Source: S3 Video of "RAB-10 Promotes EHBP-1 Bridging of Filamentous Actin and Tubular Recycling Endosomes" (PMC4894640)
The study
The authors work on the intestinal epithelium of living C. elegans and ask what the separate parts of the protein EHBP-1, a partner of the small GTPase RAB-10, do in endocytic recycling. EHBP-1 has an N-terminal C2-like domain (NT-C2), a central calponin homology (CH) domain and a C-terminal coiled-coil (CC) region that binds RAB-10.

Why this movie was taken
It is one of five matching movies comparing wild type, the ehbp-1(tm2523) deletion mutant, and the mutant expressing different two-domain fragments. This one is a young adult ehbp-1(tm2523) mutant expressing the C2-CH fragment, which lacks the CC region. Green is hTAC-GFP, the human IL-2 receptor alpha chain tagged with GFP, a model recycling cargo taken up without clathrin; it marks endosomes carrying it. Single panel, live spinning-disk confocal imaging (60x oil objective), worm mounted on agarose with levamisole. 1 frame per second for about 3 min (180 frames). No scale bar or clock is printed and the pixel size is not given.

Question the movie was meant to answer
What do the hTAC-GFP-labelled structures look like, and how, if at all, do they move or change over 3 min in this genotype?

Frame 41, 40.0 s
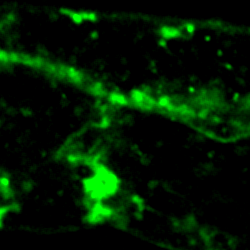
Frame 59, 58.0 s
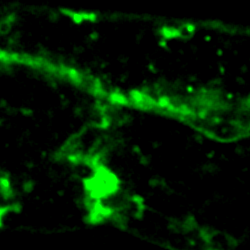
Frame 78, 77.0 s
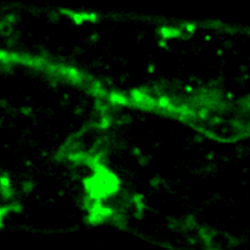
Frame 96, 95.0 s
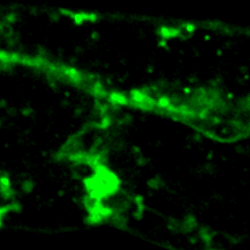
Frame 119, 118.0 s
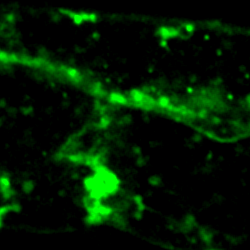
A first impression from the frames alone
A transient rod reaches a neighbouring endosome, then the two endosomes slowly swap brightness without fusing. Seen: by 40 s small bodies line up toward the dim lower endosome. By 46 s they form a thin straight rod that touches or nearly touches it, and by 51-58 s the rod has shortened into a compact oval. For about the next minute the former rod is the brighter partner. The two are about equal near 134 s, and by 163-179 s the lower endosome is clearly the brighter. The notes treat the joining and the later dimming as separate events. Inference: together they could be a brief tubular contact followed by slow cargo transfer between endosomes that stay separate (kiss-and-run, or a thin bridge). This would be RAB-10-independent exchange if it happens without the coiled coil. Opposite tilting of the two bodies in a thin section is the main rival.

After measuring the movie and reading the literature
Small body joins endosome; no brightness swap shown
In one worm gut cell a small body beside a recycling endosome lines up with and appears to merge into the neighbouring structure within about ten seconds, but the later reversal in brightness of the two endosomes does not look like cargo passing between them, because the one that dims at its peak only spreads out and their combined signal keeps rising.

The deciding tests, z-stacks and bleaching one partner, cannot be run on this movie, and this is one pair in one animal. Within that limit, the rod and the brightness reversal are seen; an exchange of cargo is not.

A small body lies beside the lower endosome before the event. At 40-44 s it brightens and lines up with the upper structure, at 44-47 s there is one rod, by about 50 s an oval. The rod therefore ends as the upper body. Total signal rises about 20% in fixed masks during this step and the lower endosome does not lose any, so I cannot show that the body budded from it; entering focus is possible. Fusion is inferred.

An automatic detector finds this event and five other merge-like ones here, 37 in wild type and none in the three unrescued movies. This follows the paper's movement counts, about 7, 18 and 1-3. Run backwards in time it gives 3, 25, 0, 2 and 1, so part of the counts is chance or splitting, and there is one movie per genotype.

Peak signal then reverses, 90/63 to 66/91. A transfer should keep the sum constant. It rises 36%, the upper body's disc is level overall, and a fit shows it widening while its integral rises. Short-term changes are not opposed. Against my reading, the upper disc does fall 15% from its maximum at 75-90 s, but that is less than half of what the lower gains, and the saddle between the bodies fills in late. Brightening is also not general: 10 of 46 tracks rise as much as the pair's sum, two of them on one uninvolved body, and dim bodies rise only 1.17-fold in the median. So local focus, shape or loading changes are the simplest account, about 75%, with partial transfer not excluded. Neighbour pairs reverse in 1 of 21 cases, distant pairs in 57 of 1060.

The source paper counts movements but I found no mention of merging or exchange in the text passages, Fig 6 or S1, S2, S3, S6 and S8 Figs. A later paper with the same cargo describes budding, suspension, fission and fusion with the opposite endosome (PMC7239482), and kiss-and-run in this tissue is published (PMC9359993). What is left as new is a single example in a C2-CH-rescued animal. RAB-10 independence would not follow in any case.

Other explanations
Kiss-and-run or thin-bridge transfer from U to L: predicts constant sum and mirror-image change. Sum rises, r about 0; for it, U's disc falls 15% after t75-90 and the late saddle exceeds mirrored flanks, 37 against 21 at t145-155 (22 against 22 at t56-65), which spreading of U can also give. About 8%.
Opposite tilting of the two: fits the peaks, not U's fitted integral. About 20% as a contributor.
Independent loading of L: not separable from focus. About 25% as a contributor.
Small body merely moving into focus during the rod: about 25%; the fixed-mask rise speaks for it.
Drift, duplicate frames, bleaching, saturation: rejected.
Chance rank crossing: 1 of 21 near pairs (this pair) against 57 of 1060 distant pairs in this movie; one pair cannot show a neighbour effect.

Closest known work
PMC7239482 (passages opened), nearest: hTAC-GFP in the living worm intestine, tubule dynamics as budding, suspension, fission and carrier fusion with the opposite endosomal structure. Same cargo, tissue and sequence. Differs: wild type and sid-3 with DYN-1-mCherry. Left as new: only one example in a C2-CH-rescued animal.
PMC9359993 (passages opened): kiss-and-run of Rab5, Rab11 and Rab10 vesicles on SNX1 endosomes in worm intestine, about 7 s periodicity. Same tissue and proposed mechanism; differs in two-colour docking lasting seconds, no two-minute reversal.
PMC4894640 (source, opened): counts movement events, not carrier fate.
PMC8219167: opening only in search results, not opened.

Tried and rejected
Sum conservation (fails; near-conserved only with a moving partition). Anticorrelation (absent). Bridge from the saddle (none after the rod, ambiguous late). Neighbour against distant reversals in five movies: near/far 1/21 and 57/1060, 12/85 and 792/4865, 0/21 and 62/969, 0/38 and 17/2107, 1/19 and 27/1634; no clear excess, but the C2-CC 1/19 against 1.7% is uninformative, and wild-type tracks can land on one bright object, inflating 12. First merge-detector run returned nothing, so it was split and rerun; the rerun finds the target event, so zeros in three movies count, with the caveat that those movies also hold fewer moving objects. Earlier statement that dim bodies generally brighten was too wide and is withdrawn. Fixed masks lose L late as it moves about 5 px, so late trends use tracked discs and fits.

